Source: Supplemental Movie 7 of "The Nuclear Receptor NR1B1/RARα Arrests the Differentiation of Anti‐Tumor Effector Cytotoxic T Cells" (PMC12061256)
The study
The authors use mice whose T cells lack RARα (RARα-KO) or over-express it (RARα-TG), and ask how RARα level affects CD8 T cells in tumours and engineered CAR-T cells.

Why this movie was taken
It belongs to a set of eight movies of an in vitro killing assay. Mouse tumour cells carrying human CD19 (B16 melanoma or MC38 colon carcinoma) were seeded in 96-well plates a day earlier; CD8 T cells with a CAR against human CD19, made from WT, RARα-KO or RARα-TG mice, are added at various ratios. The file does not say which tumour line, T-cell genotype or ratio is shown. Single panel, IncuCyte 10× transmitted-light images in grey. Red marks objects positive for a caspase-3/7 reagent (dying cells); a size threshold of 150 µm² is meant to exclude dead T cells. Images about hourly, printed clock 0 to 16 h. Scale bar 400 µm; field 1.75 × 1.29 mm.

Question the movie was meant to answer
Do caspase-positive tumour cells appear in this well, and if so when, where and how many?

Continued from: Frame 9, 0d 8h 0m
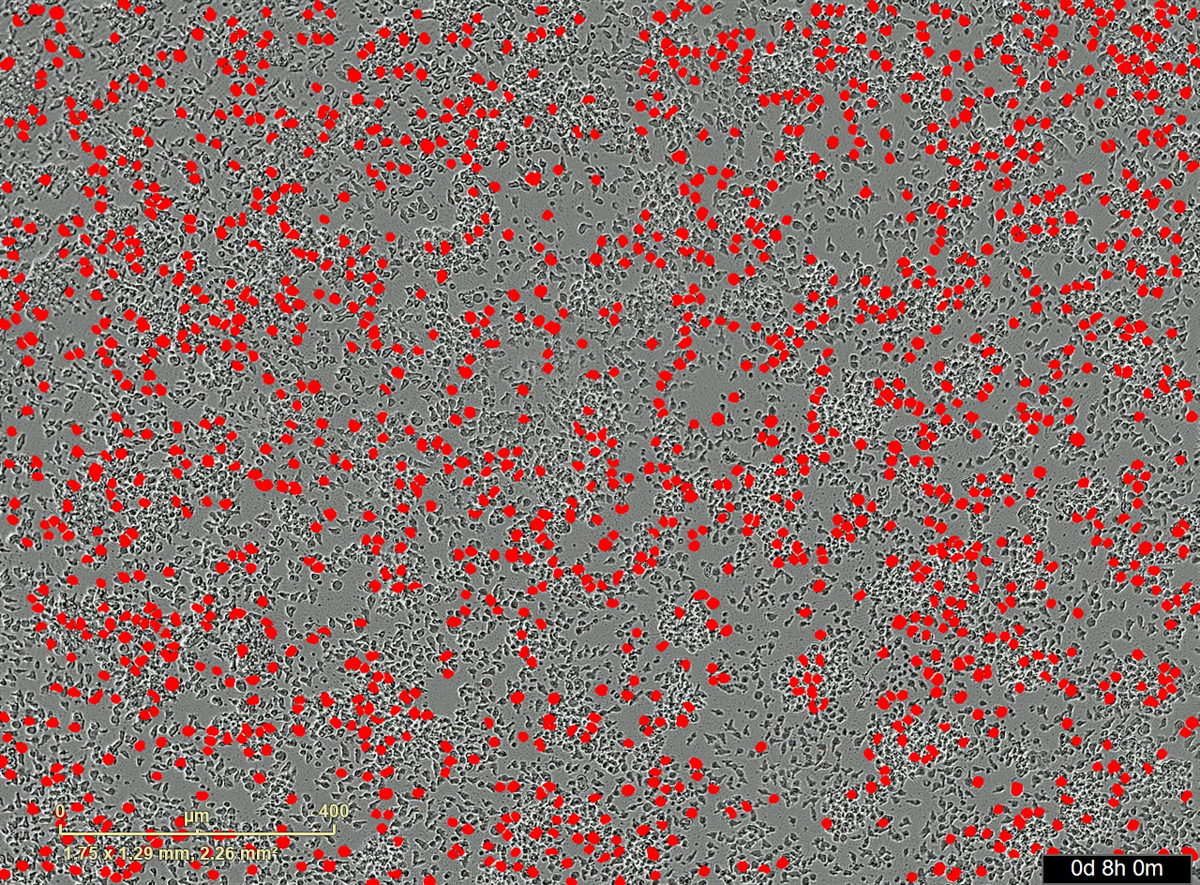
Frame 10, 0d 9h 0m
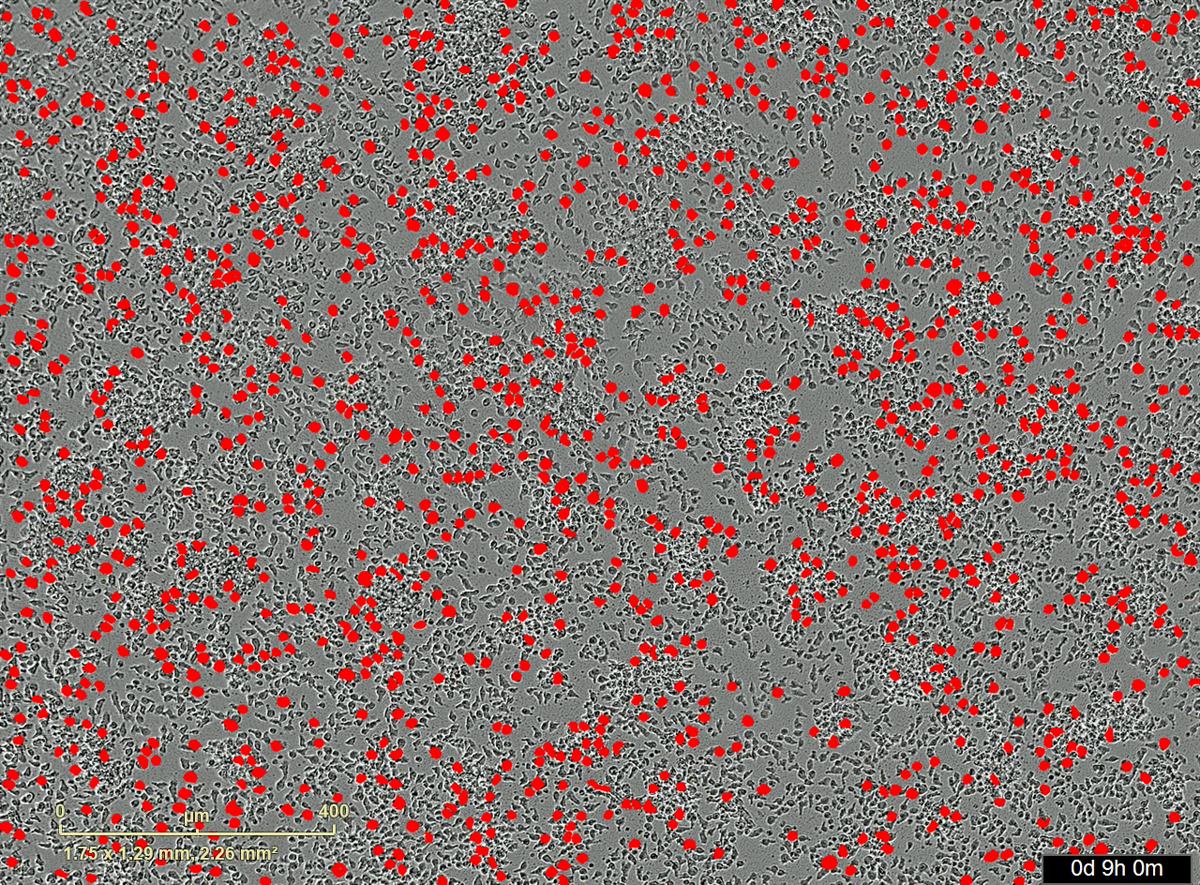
The CAR T-cell reaction passes its peak: the caspase-positive count falls to about 1,200, roughly a tenth below 8 h. Loss of older marks now exceeds new caspase activation, as expected when few intact targets remain.

Several T-cell clusters reappear with similar shapes and spacing but displaced together by roughly 115 µm. This is the imaged field returning to its earlier position, since tumour cells firmly attached in a companion well shift the same way, so it is neither collective migration nor drift of a loose layer. Within the matched clusters, the marks change more than the outlines, which fits turnover or jostling of dying cells inside aggregates of mostly unmarked, probably living T cells.

Between clusters, most T cells are still tapered and unmarked, so target scarcity remains likelier than killer death as the brake. A faint flat patch persists mid-field with marked cells around it; survivors and adherent remnants remain indistinguishable.

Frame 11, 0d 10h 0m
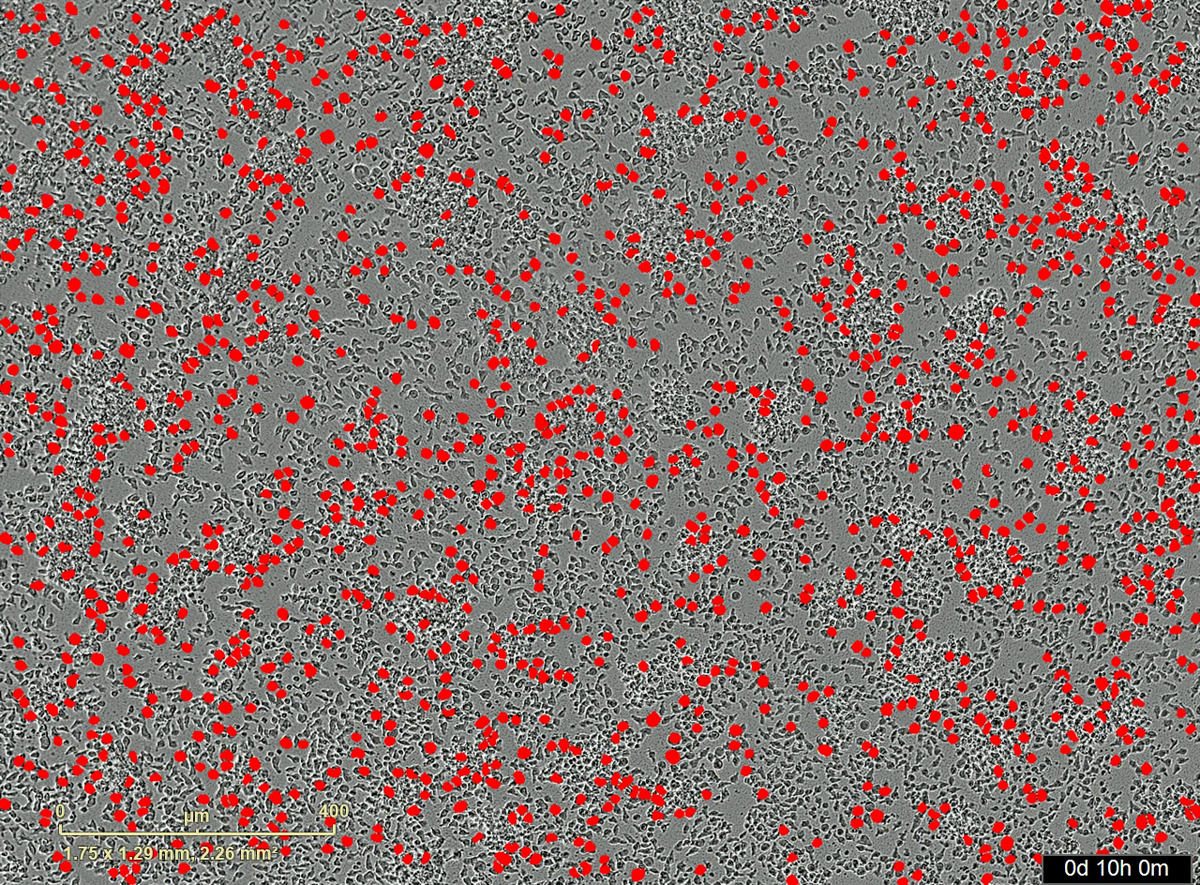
The CAR T-cell reaction holds level in this hour: the caspase-positive count is about 1,200-1,230, not clearly different from 9 h. Any new apoptosis is therefore only balancing the loss of older dying cells as they fragment, detach or lose signal.

Several T-cell clusters stay near their earlier positions, without the large common displacement of the last interval, yet the marks around them are again rearranged. That points to local turnover and jostling rather than a field shift. In a few clusters the marks line the rim while the interior is mostly unmarked, although across the whole layer marks are only slightly commoner at rims than chance would give. Motile T cells may be pushing loosened dying cells outward, or fresh deaths may be occurring at the edge.

Between clusters, abundant T cells remain tapered and unmarked, so they probably keep searching with few targets left. The faint mid-field patch is still ambiguous, and complete clearance remains unproven.

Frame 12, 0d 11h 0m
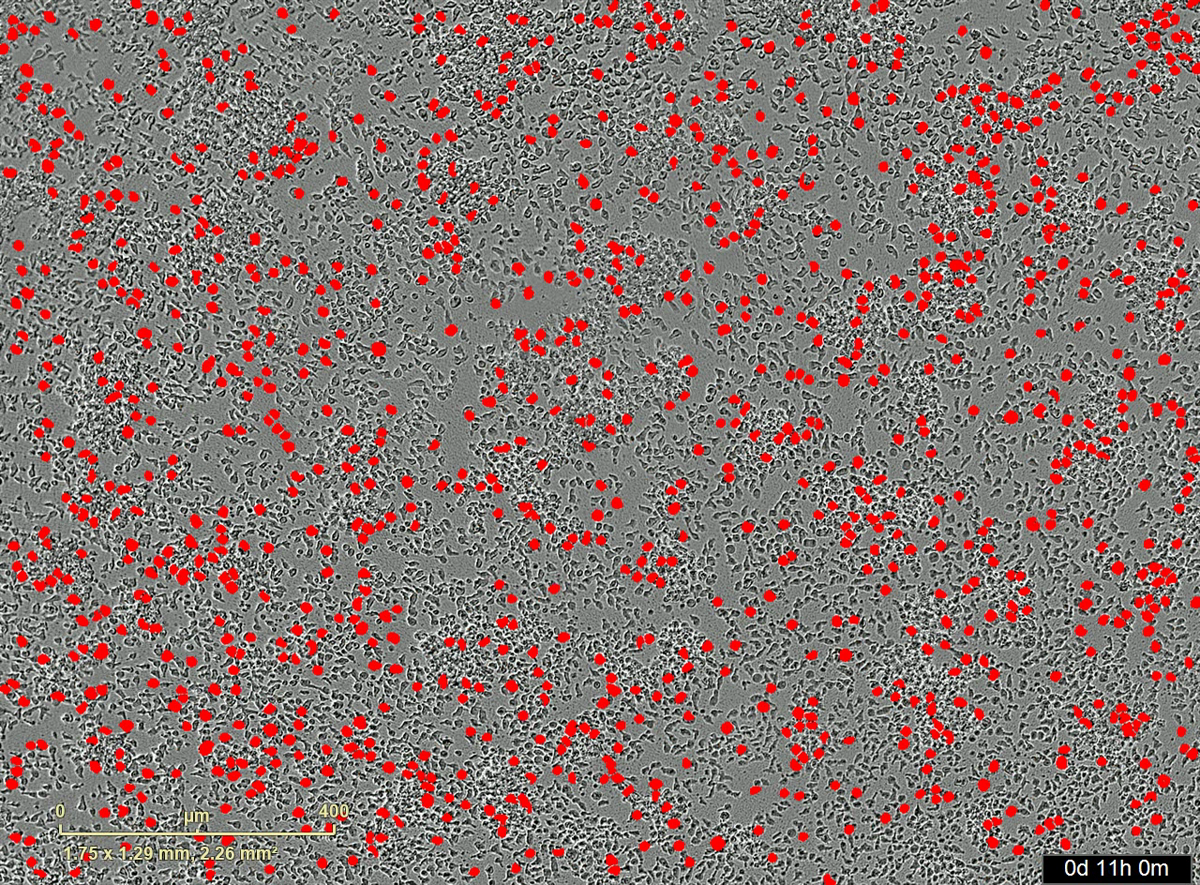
The CAR T-cell reaction moves from plateau into decline. The caspase-positive count falls to about 1,000, a drop of roughly a sixth in one hour and a quarter below the 8 h peak, so dying cells are being lost faster than new ones appear. The assay includes no added macrophages to clear corpses, so they probably go on to secondary necrosis, break into pieces below the size cut-off, leak their signal or float out of focus. A falling count therefore does not mean that targets have recovered.

T-cell clusters persist but shift and change outline without an obvious common displacement, and marks now gather inside some of them as well as at their rims. This weakens the outward-pushing idea from 10 h. Bare surface mid-field looks more open, with no clear regrowth of spread tumour cells, though small survivors could be hidden under clusters. Most T cells outside the clusters stay tapered and unmarked, so a surviving killer population probably now outnumbers any remaining targets.

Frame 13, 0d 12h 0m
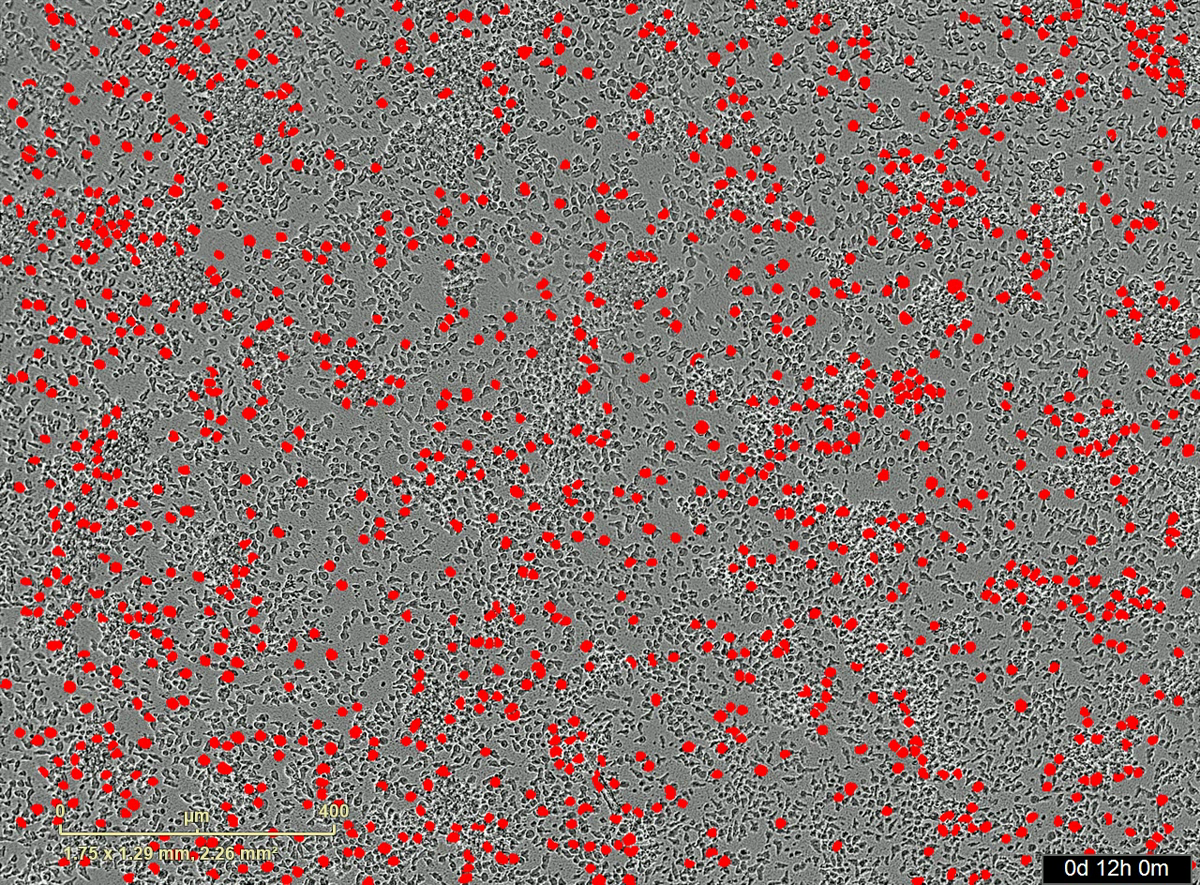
The CAR T-cell reaction has little net momentum left: the caspase-positive count is about 1,020-1,060, so the decline I described at 11 h pauses. New caspase activation and loss of older dying cells are probably near balance, at about three quarters of the 7-8 h peak.

Locally there is still turnover. A tight group of about a dozen marked cells now sits mid-right, close to where a compact, mostly unmarked cluster lay an hour ago. Cells inside that cluster may have activated caspases nearly together, either as hidden targets hit late or as T cells dying after repeated activation. However, jostling could also have gathered cells that were already dying, and hourly frames cannot separate these.

Other clusters carry marks mainly at their edges or almost none, so their contents differ; overall, marks at cluster rims are now about half again as dense as chance would give. Bare surface shrinks as small unmarked T cells occupy it, with no obvious regrowth of spread tumour cells, and most T cells outside clusters remain tapered.

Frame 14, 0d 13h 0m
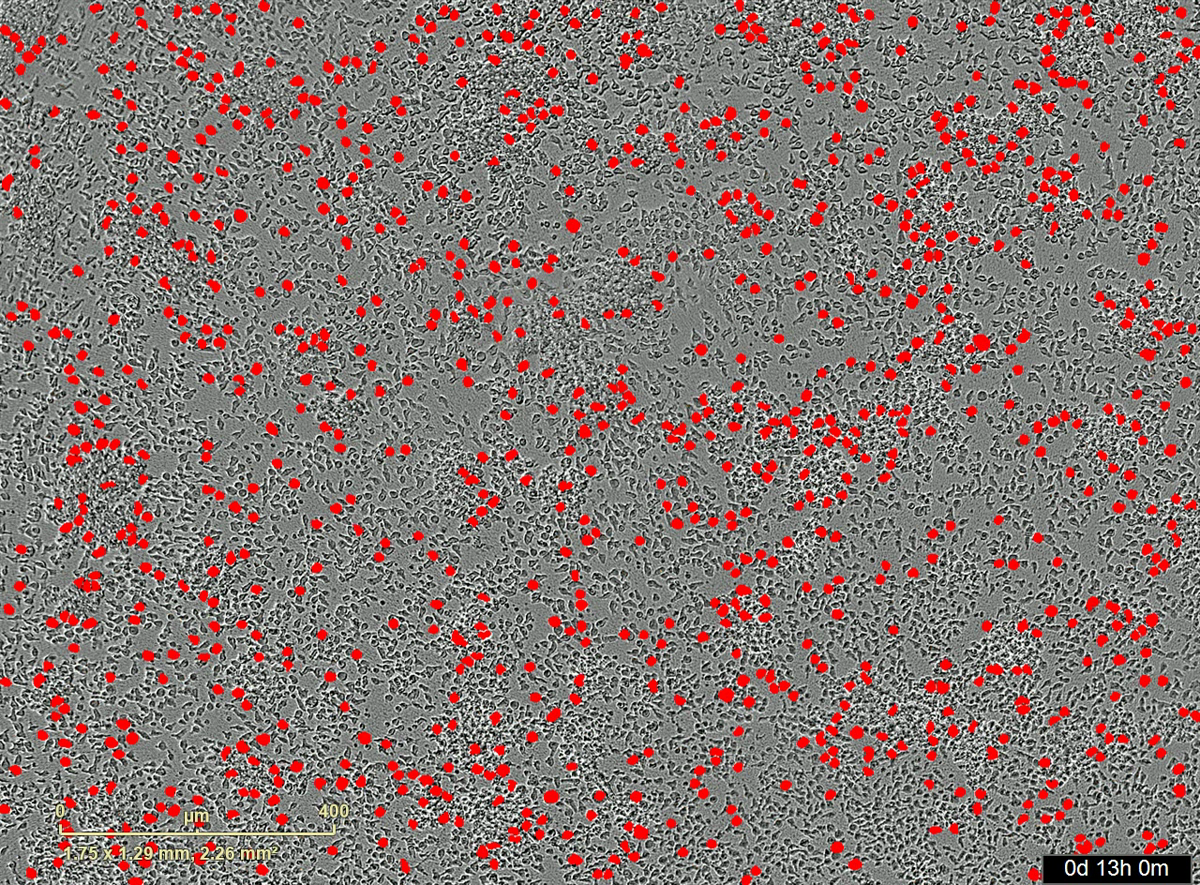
The CAR T-cell reaction stays in its late, low-momentum phase. The caspase-positive count falls to about 940, roughly a tenth below 12 h, so new apoptosis does not keep up with the loss of older dying cells.

The tight group of marked cells I singled out at 12 h is no longer recognisable. Its cells have probably been scattered by motile T cells, or have broken up. That weakens my idea of a near-synchronous death inside one cluster, since temporary gathering would look the same. T-cell clusters have again changed outline, and marks remain concentrated along the inner edges of many of them, often with interiors mostly unmarked.

Faint, flat, elongated patches are visible mid-field and near the left edge, beneath or beside T cells. They may be surviving tumour cells or adherent remnants, so clearance is still unproven. Between clusters, most T cells remain tapered and unmarked, so the killers have probably outlasted most of their accessible targets.

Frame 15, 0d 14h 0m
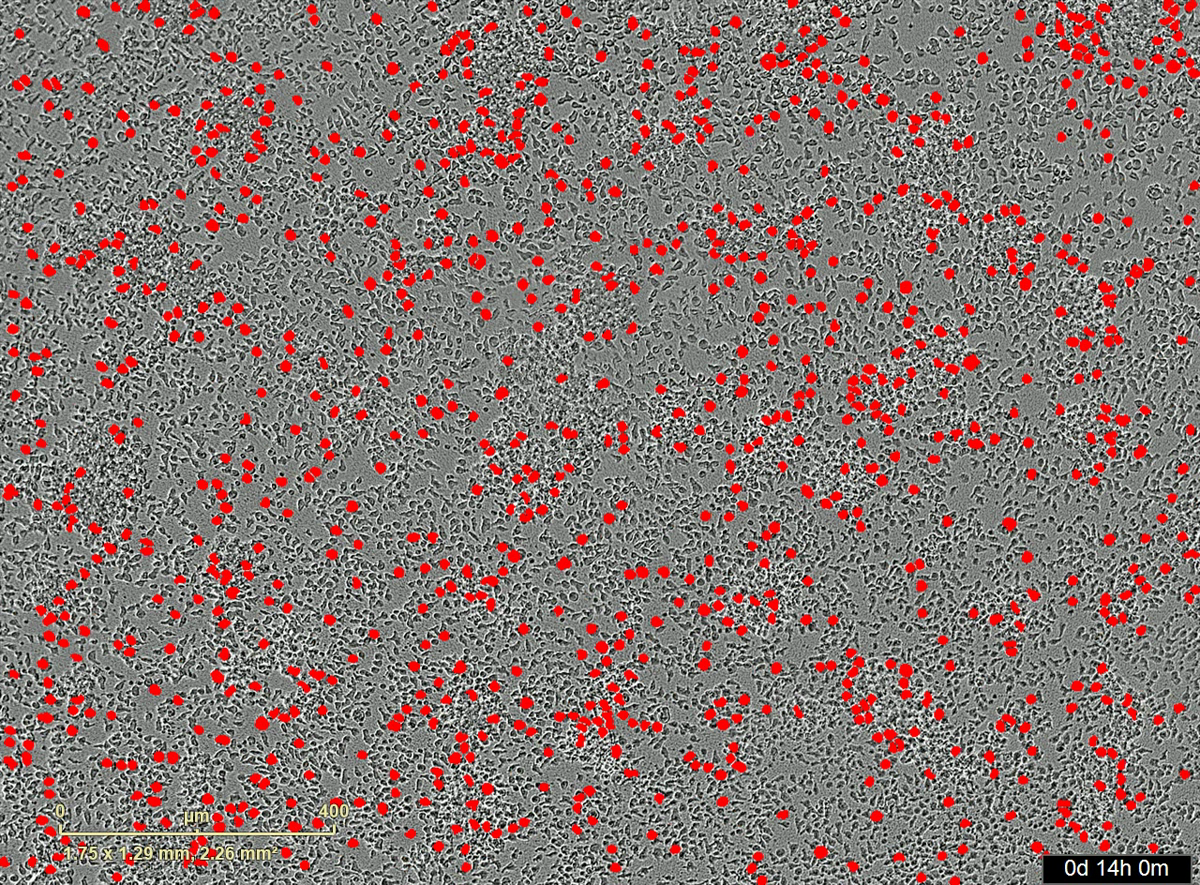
The CAR T-cell reaction remains in its late phase: the caspase-positive count is about 940, unchanged from 13 h. Any new apoptosis is still only replacing dying cells that fragment, detach or lose signal, as expected when few targets remain.

Several T-cell clusters, including those near the left edge and right of centre, keep roughly their positions while the marks around them change. These aggregates are therefore probably held by T-cell adhesion, with dying cells loosely attached and exchanged or displaced. A denser marked group has formed around a cluster low in mid-field, but the group at 12 h dispersed within an hour, so gathering is as plausible as a local burst of death.

The faint, flat patches mid-field and near the left edge are harder to make out. Late kills, detached remnants or overlying T cells could each explain this, and T cells are indeed covering more of the cleared surface, of which only about 5% of the field is left open. Clearance is likelier but unproven. Abundant unmarked T cells between clusters still argue against mass killer death.

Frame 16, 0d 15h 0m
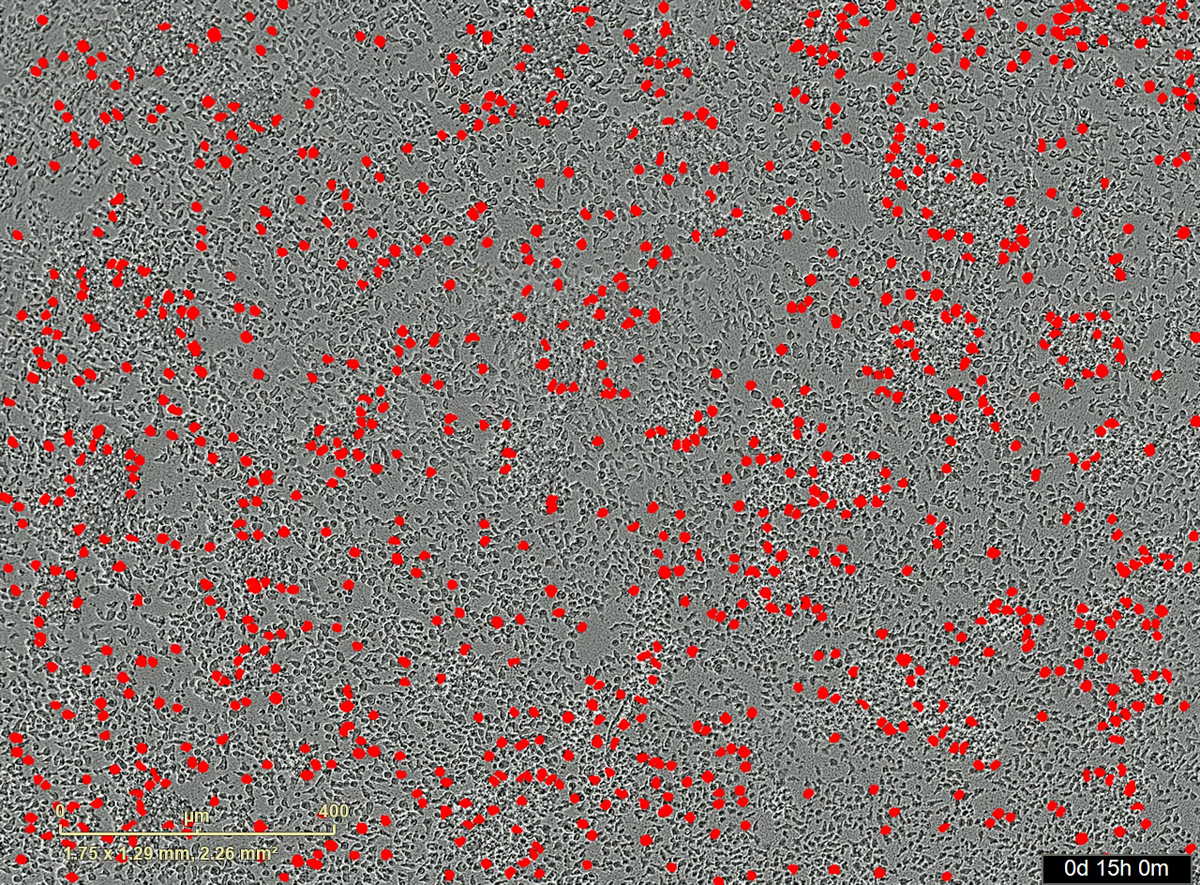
The CAR T-cell reaction is still winding down: the caspase-positive count is about 860, roughly a tenth below 14 h and well under the 7-8 h peak. New apoptosis, from late targets or T cells, therefore only partly replaces older dying cells as they break up, detach or lose signal.

Several clusters on the right half now carry marks as partial rings around mostly unmarked interiors. Across the layer, marks have stayed about half again as dense at cluster rims as chance would give since 12 h, so this is more than isolated coincidence. It fits living T cells adhering in the core while loosened dying cells collect outside, though deaths at the edge are not excluded and some cores are marked too. The dense marked group low in mid-field has loosened into a wider scatter, which favours temporary gathering over a local burst of death.

Unmarked, often tapered T cells remain abundant and keep filling the cleared surface; the small bare gaps left between them show no spread tumour cells regrowing. Survivors hidden under clusters remain possible.

